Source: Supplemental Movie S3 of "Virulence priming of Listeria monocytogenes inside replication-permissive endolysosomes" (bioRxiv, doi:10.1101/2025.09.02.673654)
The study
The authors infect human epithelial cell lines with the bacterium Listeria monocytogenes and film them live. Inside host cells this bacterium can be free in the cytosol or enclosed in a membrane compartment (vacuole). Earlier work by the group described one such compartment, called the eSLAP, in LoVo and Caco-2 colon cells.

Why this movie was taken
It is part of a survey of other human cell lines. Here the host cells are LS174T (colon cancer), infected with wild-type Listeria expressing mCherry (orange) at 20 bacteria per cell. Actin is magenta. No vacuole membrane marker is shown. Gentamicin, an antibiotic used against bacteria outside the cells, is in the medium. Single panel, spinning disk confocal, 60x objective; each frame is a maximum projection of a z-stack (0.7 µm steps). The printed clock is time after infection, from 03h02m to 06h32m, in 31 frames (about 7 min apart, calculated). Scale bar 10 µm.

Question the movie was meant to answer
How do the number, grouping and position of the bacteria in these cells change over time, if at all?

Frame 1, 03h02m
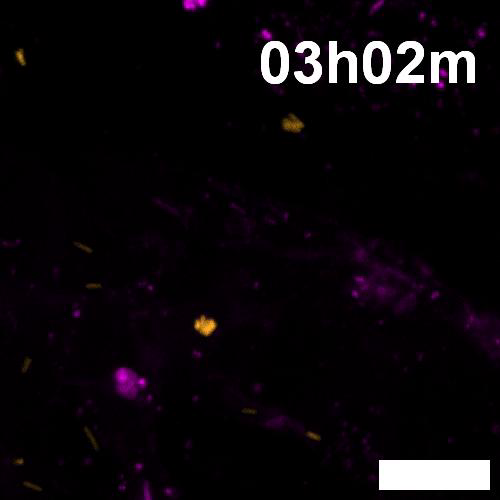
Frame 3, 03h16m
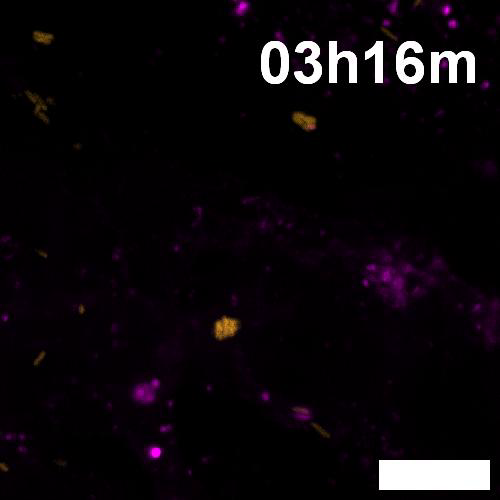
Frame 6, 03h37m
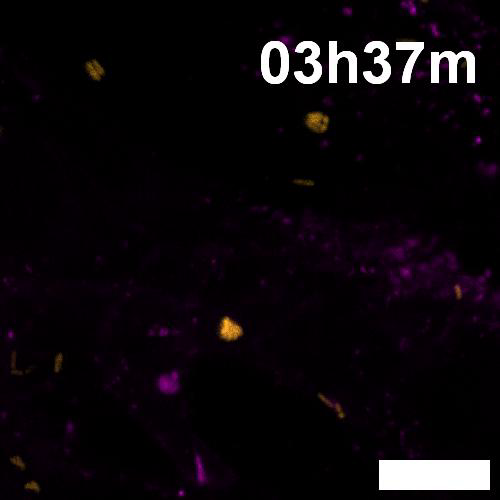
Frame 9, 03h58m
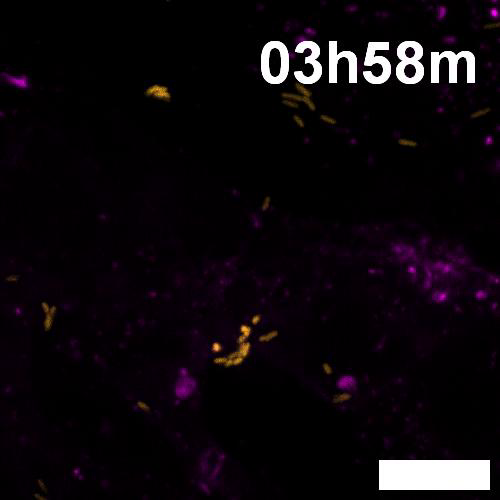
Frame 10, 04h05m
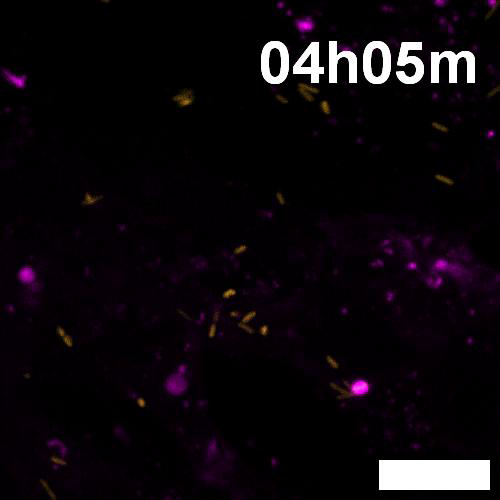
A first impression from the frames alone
One compact group triples, then stops growing, and never disperses while its neighbours open. Seen: this group goes from a small object to about six or seven resolvable rods. Its signal is about three times the start by 04h26 and not clearly higher an hour later. It stays about 2 µm across to the end, with identity interrupted near 06h11. Other bacteria divide meanwhile. Inference: a vacuole that failed to open and became restrictive, bacteria that switched to slow growth, or a surface-adhesive aggregate. Arrest after growth differs from a clump that was inert from the start. Stacking and focus loss could hide later growth.

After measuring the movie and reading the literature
One Listeria cluster outlasts neighbours; growth arrest is unproven
One of three compact packets of Listeria followed in one movie of colon-cancer cells stays together after the other two have burst, but the claim that it stopped growing is not proven: its projected brightness is flat while its rods lengthen and appear to divide again, and it later partly leaves the imaged depth.

The deciding tests, a 3D signal sum, a vacuole marker and an inside/outside stain, cannot be run on this movie, which is a maximum projection. What follows is one packet in one movie.

Wild-type Listeria usually leave their entry vacuole within minutes, but some multiply in compartments called eSLAPs, which later burst. Of three packets followed here, two are open by 03h58m. The question was whether the third tripled, stopped growing and never opened.

It stays compact in the 30 of 31 frames where it is visible. Identity across the 06h11m gap is inferred from its path. Signal rises threefold by 04h26m, or about 2.3-fold from comparable flat views, roughly one doubling.

The sum is then flat: 0.03/h to 05h15m and -0.08/h to 05h29m. This supports the first reader, since growing packets mostly give 0.37/h or more, with lows of 0.25-0.26/h in SK-BR-3 and T84. But the measure is unreliable: a T84 packet lost 26% of its projected signal in one frame while still closed, just before opening. My first version of the comparison had left out that frame.

Shape speaks against arrest. Length increases over frames 13-22 at six of six thresholds (five with p<0.05, frames not independent). Gaps halfway along adjacent rods appear at 03h44m, are almost absent from 04h33m to 04h54m, and return at 05h15m and 05h29m, 91-105 min later. That is close to the published doubling of 102 ± 36 min. Area is mixed: rising at all thresholds to frame 20, but flat to frame 22 at the two strictest, and un-stacking could widen it. Sliding rods could also mimic lengthening. So slowing is possible and arrest is not shown.

After 05h29m growth cannot be judged: parts blur and signal vanishes at 06h11m, then returns, while rods elsewhere stay sharp. This fits a group leaving the imaged depth.

Staying closed is ordinary. The group's 2020 paper, the nearest that I opened, reports eSLAPs opening at very different times and some intact at 9 h; the preprint says they persist several hours. Fig S1B shows this group unmarked and stops at 03h58m. None of five other movies has a clear grow-then-stop packet; one small T84 packet is a weak, unresolved parallel. LisCVs, known slow-growing vacuoles, arise over days, a poor match.

A surface clump is not excluded: the area has little actin signal, though the group grows in gentamicin. Best reading: a long-lived eSLAP-like packet not yet open, about 70%. Decisive test: the original z-stacks, taller, segmented in 3D, with LAMP1.

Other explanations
1. True slowing or arrest inside a closed vacuole, about 15%. For: flat sum; flat area at the two strictest thresholds over 13-22. Against: lengthening at all six thresholds, and gaps at frames 20 and 22.
2. Extracellular or surface-attached clump, about 10%. For: it lies in an area with almost no actin signal, moves about 23 µm net, tumbles, and leaves the stack near loose groups seen in single frames. Against: it grows in gentamicin; the upper-right packet in a similarly dark area was marked by the authors as a growing eSLAP. No inside/outside stain, so not excluded.
3. Cytosolic bacteria that stay stuck together, about 5%. For: no membrane marker. Against: bacteria released from the 2 other packets in this movie separate within a few frames.
4. Bleaching or display scaling as the sole cause: rejected.

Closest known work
NEAREST: PMC7580998 (opened, checks, passages), same group, LoVo/Caco-2. Same: packets grow for hours, open at very different times, some intact at 9 h; doubling 102 ± 36 min (n=18). Differs: vacuole marked by LLO-FAST; different cell line; no grow-then-stop packet in the passages read. Left as new: nothing for staying closed, beyond one example in LS174T; growth arrest would be new but is not shown.
PMC5708623 (opened): slow or non-replicating Listeria vacuoles (LisCVs) in hepatocytes and trophoblast cells. Differs: they form after cytosolic spread, over days.
Macrophage SLAPs, doubling about 8 h: only as cited in PMC7580998 and the preprint.
PMC10478088, PMC11838505: search abstracts only; neither abstract concerns single closed vacuoles.

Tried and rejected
Flat projected sum as proof of arrest: rejected, since a closed T84 packet lost 26% in one frame. Outline area as proof of growth: downgraded, since it depends on threshold and un-stacking. Rod-equivalents (group sum / median isolated rod): about 4 to 8 and then flat, which favours the first reader, but reference rods vary with depth. Bleaching as sole cause. Global focus loss. A first tracker lost several comparison packets; a second recovered HCT-116 and SK-BR-3, but Huh-7 failed and MCF-7 was not measured, so both are judged by eye only. Flat-view area doubling of 184 min, slower than the published value: area under-reports growth of a 3D packet, so not compared directly. Area slope bootstrap over 13-22 includes zero.

